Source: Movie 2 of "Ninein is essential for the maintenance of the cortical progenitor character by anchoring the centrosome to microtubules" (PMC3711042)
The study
The authors work on apical progenitors of the embryonic rat neocortex, whose nuclei move along the apical–basal axis during the cell cycle (interkinetic nuclear migration). They test what the centrosomal protein ninein does in these cells.

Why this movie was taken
It is a treated example, to be compared with a control-siRNA cell in another movie. Embryonic cortex was electroporated at E16.5 with an RFP construct and siRNA against ninein (947 si), then sliced, cultured in collagen gel and filmed on a confocal microscope (20× objective). The bright signal, shown in greyscale, is taken to be RFP, which fills labelled cells and shows their shape. According to the caption, an arrowhead marks the nucleus of the followed progenitor and arrows mark its apical process. Images were taken every 30 min as merged Z-stacks; the file repeats frames (28 frames, about 10 distinct). The grey horizontal bar is not explained in the text. No clock or scale bar is visible in the frames seen.

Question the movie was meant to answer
How does the nucleus or cell body of a ninein-siRNA progenitor move, if at all, over the recording?

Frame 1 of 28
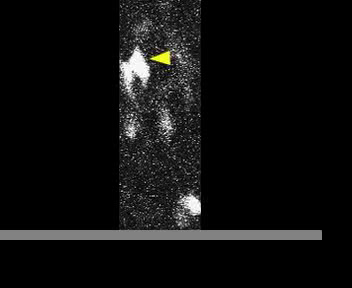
Apical progenitors of the embryonic neocortex span the tissue, each with an apical process anchored at the ventricular surface and a basal process reaching toward the pia. In other work, their nuclei shuttle with the cell cycle: they move basally in G1, pass through S phase away from the ventricle, then return apically in G2, largely by dynein pulling along microtubules toward the apical centrosome, to divide at the surface. Ninein anchors microtubules at the centrosome, so depleting it could weaken the track or the anchor the nucleus depends on. The movie asks whether a nucleus in a ninein-siRNA cell can still make the trip.

The followed progenitor begins with its nucleus-containing cell body well away from the grey bar, which probably marks the ventricular surface. RFP fills a compact soma that tapers at the end facing away from the bar and abuts or overlaps a second labelled cell, so their outlines are hard to separate. Short extensions point toward the bar, but no continuous apical process can be followed to it; a thin one could be lost in the noise. Another labelled cell body lies close to the bar, perhaps at the apical surface. One frame cannot reveal cell-cycle phase, direction of movement or knockdown strength.

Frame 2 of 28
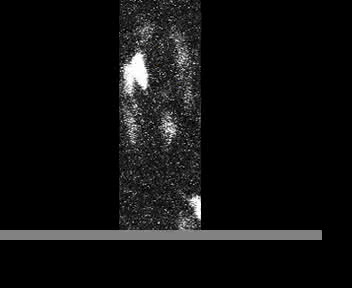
The ninein-siRNA progenitor's nucleus makes no clear journey of its own over this step, presumably one 30-min interval. Its RFP-filled soma sits slightly closer to the presumed ventricular surface, but the dimmer labelled cells around it and the cell near the surface shift the same way by a similar amount. The slice or field has therefore probably drifted, carrying the cells together, so this is not evidence of apical nuclear migration.

The soma stays elongated along the apical–basal axis, with its tapered basal end and two short apical-pointing extensions, one probably belonging to the overlapping neighbour. It shows no rounding that would suggest mitosis. Faint RFP beneath that neighbour now runs a little more continuously toward the surface, perhaps an apical process or another dim cell, but it still cannot be traced there.

A pause this short fits weakened microtubule anchoring, but equally a normal cell in S phase.

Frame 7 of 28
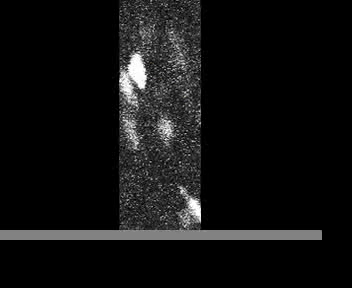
The followed progenitor's nucleus is still not travelling apically: its RFP-filled soma holds almost the same distance from the presumed ventricular surface, as does the dim cell midway, so drift is not hiding a real move. The soma is now a smooth spindle with a pointed apical end, and has not rounded as for mitosis.

The overlapping neighbour now shows an outline of its own, although it still touches the followed soma's flank. Its dimmer body lies to the side and a little closer to the surface, confirming that the second apical extension belonged to it. It may have slid apically by less than a soma length, but it has also dimmed, so a shift in focus is as likely. The cell near the surface now shows a thin process slanting basally, which may have extended or simply brightened into view.

The neighbour's uncertain shift therefore says little about whether other nuclei can move here. About an hour has passed, too little to tell impaired microtubule anchoring in the followed cell from a non-migratory cell-cycle phase.

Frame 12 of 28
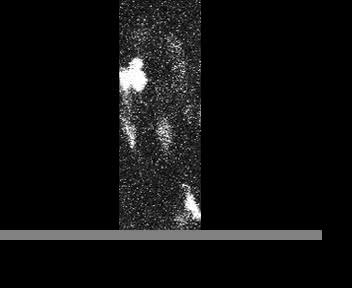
The followed ninein-siRNA progenitor's nucleus still makes no substantial apical journey. Its RFP-filled soma lies only about a tenth of a soma length closer to the presumed ventricular surface, a shift no larger than that of the dim midway cell. Its outline has changed from a smooth spindle to a narrow basal lobe with a broader apical part. The cell may be redistributing its contents apically, but overlap with the neighbour could also produce this shape.

That neighbour is now as bright as the followed cell and joined to it in projection. Because it was already present, the paired shape is not evidence of division. Its bright body also sits level with the followed soma again, so the apical slide suggested earlier was probably a focus effect.

Faint RFP runs from beneath the neighbour toward the surface, perhaps its apical process, though still with gaps. After about one and a half hours, the lack of travel fits impaired microtubule anchoring, but a non-migratory cell-cycle phase remains possible.

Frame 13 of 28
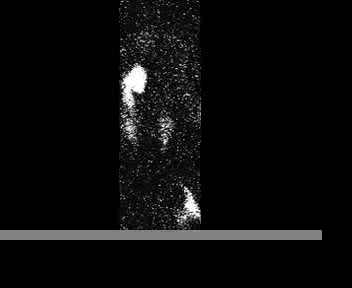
The followed ninein-siRNA progenitor pulls its cell body together rather than sending its nucleus apically. The narrow basal lobe is gone and the soma is now a compact oval. Its basal edge has moved apically by roughly a quarter of a soma length, but its apical edge by only about a tenth, while the dim midway cell stays in place. The rear of the cell has probably shortened, with at most a small nuclear shift, although a change in focus or overlap could contribute. The soma is not clearly rounded as for mitosis.

A thick, RFP-filled extension now runs apically from the side where the neighbour joins the soma, then fades into the dim patch below. This strengthens the case for an apical process, but the overlap leaves its owner uncertain, and it cannot be traced to the presumed ventricular surface. If it belongs to the followed cell, having an apical process has not been enough to bring the nucleus down so far, consistent with weakened microtubule anchoring but not proof of it.

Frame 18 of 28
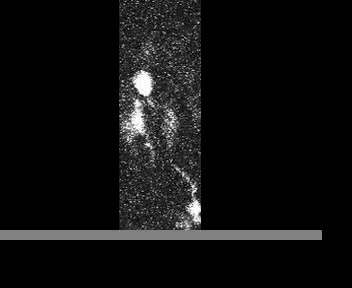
The followed ninein-siRNA progenitor still keeps its nucleus well away from the presumed ventricular surface, while its neighbour's contents have probably moved apically. The followed soma is now a separate compact oval, shifted apically by at most a fifth of its length. The neighbour no longer abuts its side: a bright spindle-shaped body lies about a soma length closer to the surface. The thick extension seen earlier therefore probably belonged to the neighbour, not the followed cell. A dim patch already lay near this spot, so a different cell brightening into focus remains possible.

A faint strand leaves the followed soma's apical tip but soon disappears. Farther apically, beyond the bright body, a thin, broken process reappears for about a soma length; it could belong to the neighbour or be a distant stretch of the followed cell's own apical process.

The cell near the surface has probably extended its basal process, whose tip reaches about a soma length farther basally. Earlier images of similar brightness showed nothing there, so better detection alone is unlikely, although a change in focus could contribute.

If the neighbour also carries siRNA, its movement would mean knockdown does not stop every nucleus; dose or cell-cycle phase could differ.

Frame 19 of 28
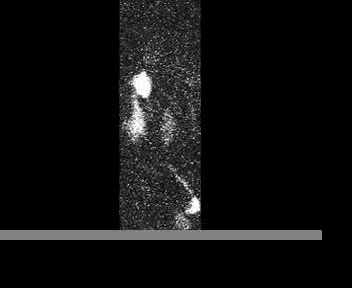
The followed ninein-siRNA progenitor again fails to send its nucleus apically. Its RFP-filled soma stays a compact oval, shifting no more than the dim midway cell, and does not round up for mitosis. The faint strand at its apical tip is no longer detectable, so its own apical process remains unidentified.

The neighbour's body persists at its more apical site and is bulkier toward the surface. It tapers basally toward the side of the followed soma, as expected if its contents moved apically and left a thin trailing process, though a separate cell coming into focus is still possible. Its broken apical process has dropped below detection, which does not show retraction.

The cell near the presumed ventricular surface has become more compact, and its basally directed process looks straighter. Its apical edge now lies slightly farther from the surface. It may be starting basal movement, but the change is small and the crop cuts off part of the cell.

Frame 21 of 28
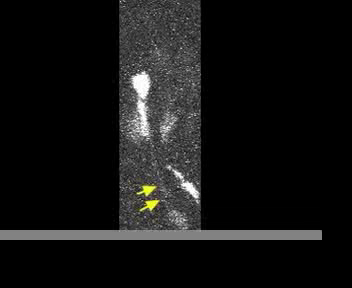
The followed ninein-siRNA progenitor keeps its nucleus in place but now shows what is probably its own apical process, apparently still reaching the ventricular side. The RFP-filled soma tapers apically into a straight rod about one and a half soma lengths long and about half the soma's width, thick enough that the neighbour's body may lie over it. From the rod's end a very faint thread continues for about two and a half more soma lengths, passing the authors' arrows, which mark the apical process, and reaching the dim cell beside the presumed ventricular surface. An apical connection without nuclear travel would fit weakened microtubule coupling rather than a missing process, though the cell-cycle phase is still unknown.

This weakens my earlier claim that the neighbour's contents moved apically: the bulky body there now resolves into this rod beside a dim, blurred cell, so part of that body was probably process.

The cell near the surface has moved basally by roughly a soma length. Its body is now a spindle along its basal process, whose tip stayed put, so the soma has probably translocated into the process. If it too carries siRNA, knockdown does not block all basal movement.

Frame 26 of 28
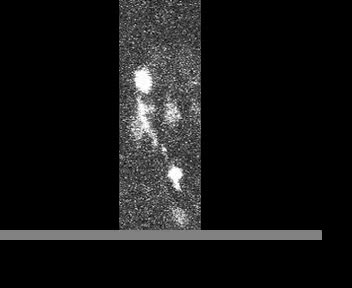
The followed ninein-siRNA progenitor's nucleus still makes no apical journey. Its soma is a compact oval again, shifted basally by only about a seventh of its length, with a faint gap beneath it. A slanted, beaded strand now runs from below the soma to the motile cell. Its near part follows the rod seen before, but its far part bends away from the faint thread that the authors' arrows marked and lines up with the motile cell's former basal tip. That far part is therefore more likely the motile cell's leading process, newly extended or in focus, than the followed cell's apical process. The faint thread itself is no longer detectable in this noisier image, which does not show retraction.

The motile cell has advanced by about another soma length along its process. The leading edge of its rounded body has reached the site of the former basal tip, and a short tail trails apically, supporting translocation into the process. Its siRNA status is unknown. The dim midway signal also lies about half a soma length farther basally, but the followed soma and the dim patch at the surface barely shift, so drift of the whole field does not explain the advance.

After perhaps four hours, the contrast makes general loss of motility in the slice unlikely. The followed nucleus's stasis fits impaired microtubule coupling, but a non-migratory cell-cycle phase remains possible.

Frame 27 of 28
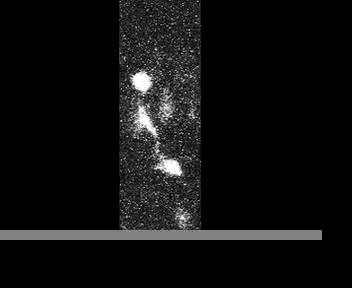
The followed ninein-siRNA progenitor rounds up where it is, with no apical nuclear travel. Its soma shortens from an oval to a near-circle and widens slightly, while its centre barely moves. Rounding can precede mitosis, which in normal apical progenitors occurs at the ventricular surface, but one round outline without division is not evidence of ectopic mitosis.

The motile cell has lost its apical tail, so its rear has come forward by roughly two-thirds of a soma length, the tail probably drawn into the body. The body itself advances basally by less than half a soma length, about twice the shift of the dim midway cell, so local tissue movement explains only part of it. The body also turns, from lying along the apical–basal axis to lying obliquely across it. It puts out two short protrusions: one points sideways, and the other points basally and meets the beaded strand. This may be a pause in which the cell reorients or becomes multipolar, though a single image cannot show that.

That contact, and a wider gap beneath the followed soma, support reading the strand's far part as the motile cell's leading process. Its thickened middle, now a spindle separate from the followed soma, is probably the neighbour's body.

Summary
Apical progenitors normally move their nuclei between the ventricular surface and deeper tissue with the cell cycle. In other work in rat cortex, the return in G2 is carried by dynein on the nuclear envelope along microtubules emanating from the apically anchored centrosome [PMC4999518], where ninein could help anchor them.

Here, over about 4.5 h (assuming ten distinct 30-min images), the followed ninein-siRNA progenitor kept its cell body far from the presumed ventricular surface. It was elongated at first (frames 1–7, about 0–1 h), compact by frame 18 (about 2.5 h) and nearly round by frame 27 (about 4.5 h). Its centre moved apically by roughly a third of its starting length. Most of this was the basal end pulling in, while the apical end barely advanced. In frame 21 (about 3.5 h) a faint apical process, marked by the authors' arrows, could be followed nearly to the surface.

Another labelled cell stayed near the surface until about 3 h, lengthening a basal process by about 2.5 h, then moved basally by about two soma lengths. Neither cell visibly divided.

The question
The movie largely answers this for the one cell: its cell body made no substantial directed journey, covering only about a tenth of the way to the presumed surface, then stalling or slipping slightly back after about 3.5 h. The dim midway cell ended farther basally, so drift does not hide an apical journey, and shortening explains much of the small shift. In the control movie, the cell body closed about three soma lengths on its own apical tip in about 3.5 h and rounded up beside it. The control's apical tip ends short of the grey bar, so the bar only approximates the surface.

The contrast fits a failed apical migration despite a probable apical connection, but cannot show that ninein loss caused it. RFP fills the cell without resolving the nucleus, knockdown and cell-cycle phase are unknown, and a cell outside G2 would also not migrate apically. Cell-cycle markers, ninein staining and measurements from many cells are needed.

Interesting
1. The followed soma shortens and rounds far from the surface (frames 7, 18, 27). The study's second ninein-siRNA example does the same: it rounds by about 2 h and stays round, undivided and away from the bar, for about 3 h more. That makes a normal mitosis an unlikely explanation there; withdrawal of processes, stress or a stalled cell cycle remain possible. In rat progenitors depleted of the dynein regulators NDE1 and NDEL1, no mitoses were seen away from the surface [PMC4999518]. Longer imaging with labelled histone and membrane, plus phospho-histone H3 and caspase staining, would separate these.

2. The cell near the surface extends a basal process, moves its body into it, loses its apical tail and finally turns across the radial axis with two short protrusions (frames 18, 21, 26, 27). It may be a newborn neuron or intermediate progenitor leaving the surface, or a progenitor in G1. The movement is quite certain, identity and siRNA status unknown. Tbr2, Pax6 and doublecortin staining, with ninein levels, would test this.

3. The beaded strand between the followed soma and the moving cell (frames 26, 27) departs from the faint apical process of frame 21. It is probably a composite: the neighbour's spindle-shaped body and the moving cell's leading process. The moving cell could also be following a radial fibre. Confidence is low, because projection can fake contact. Sparse two-colour membrane labelling at higher resolution would decide.

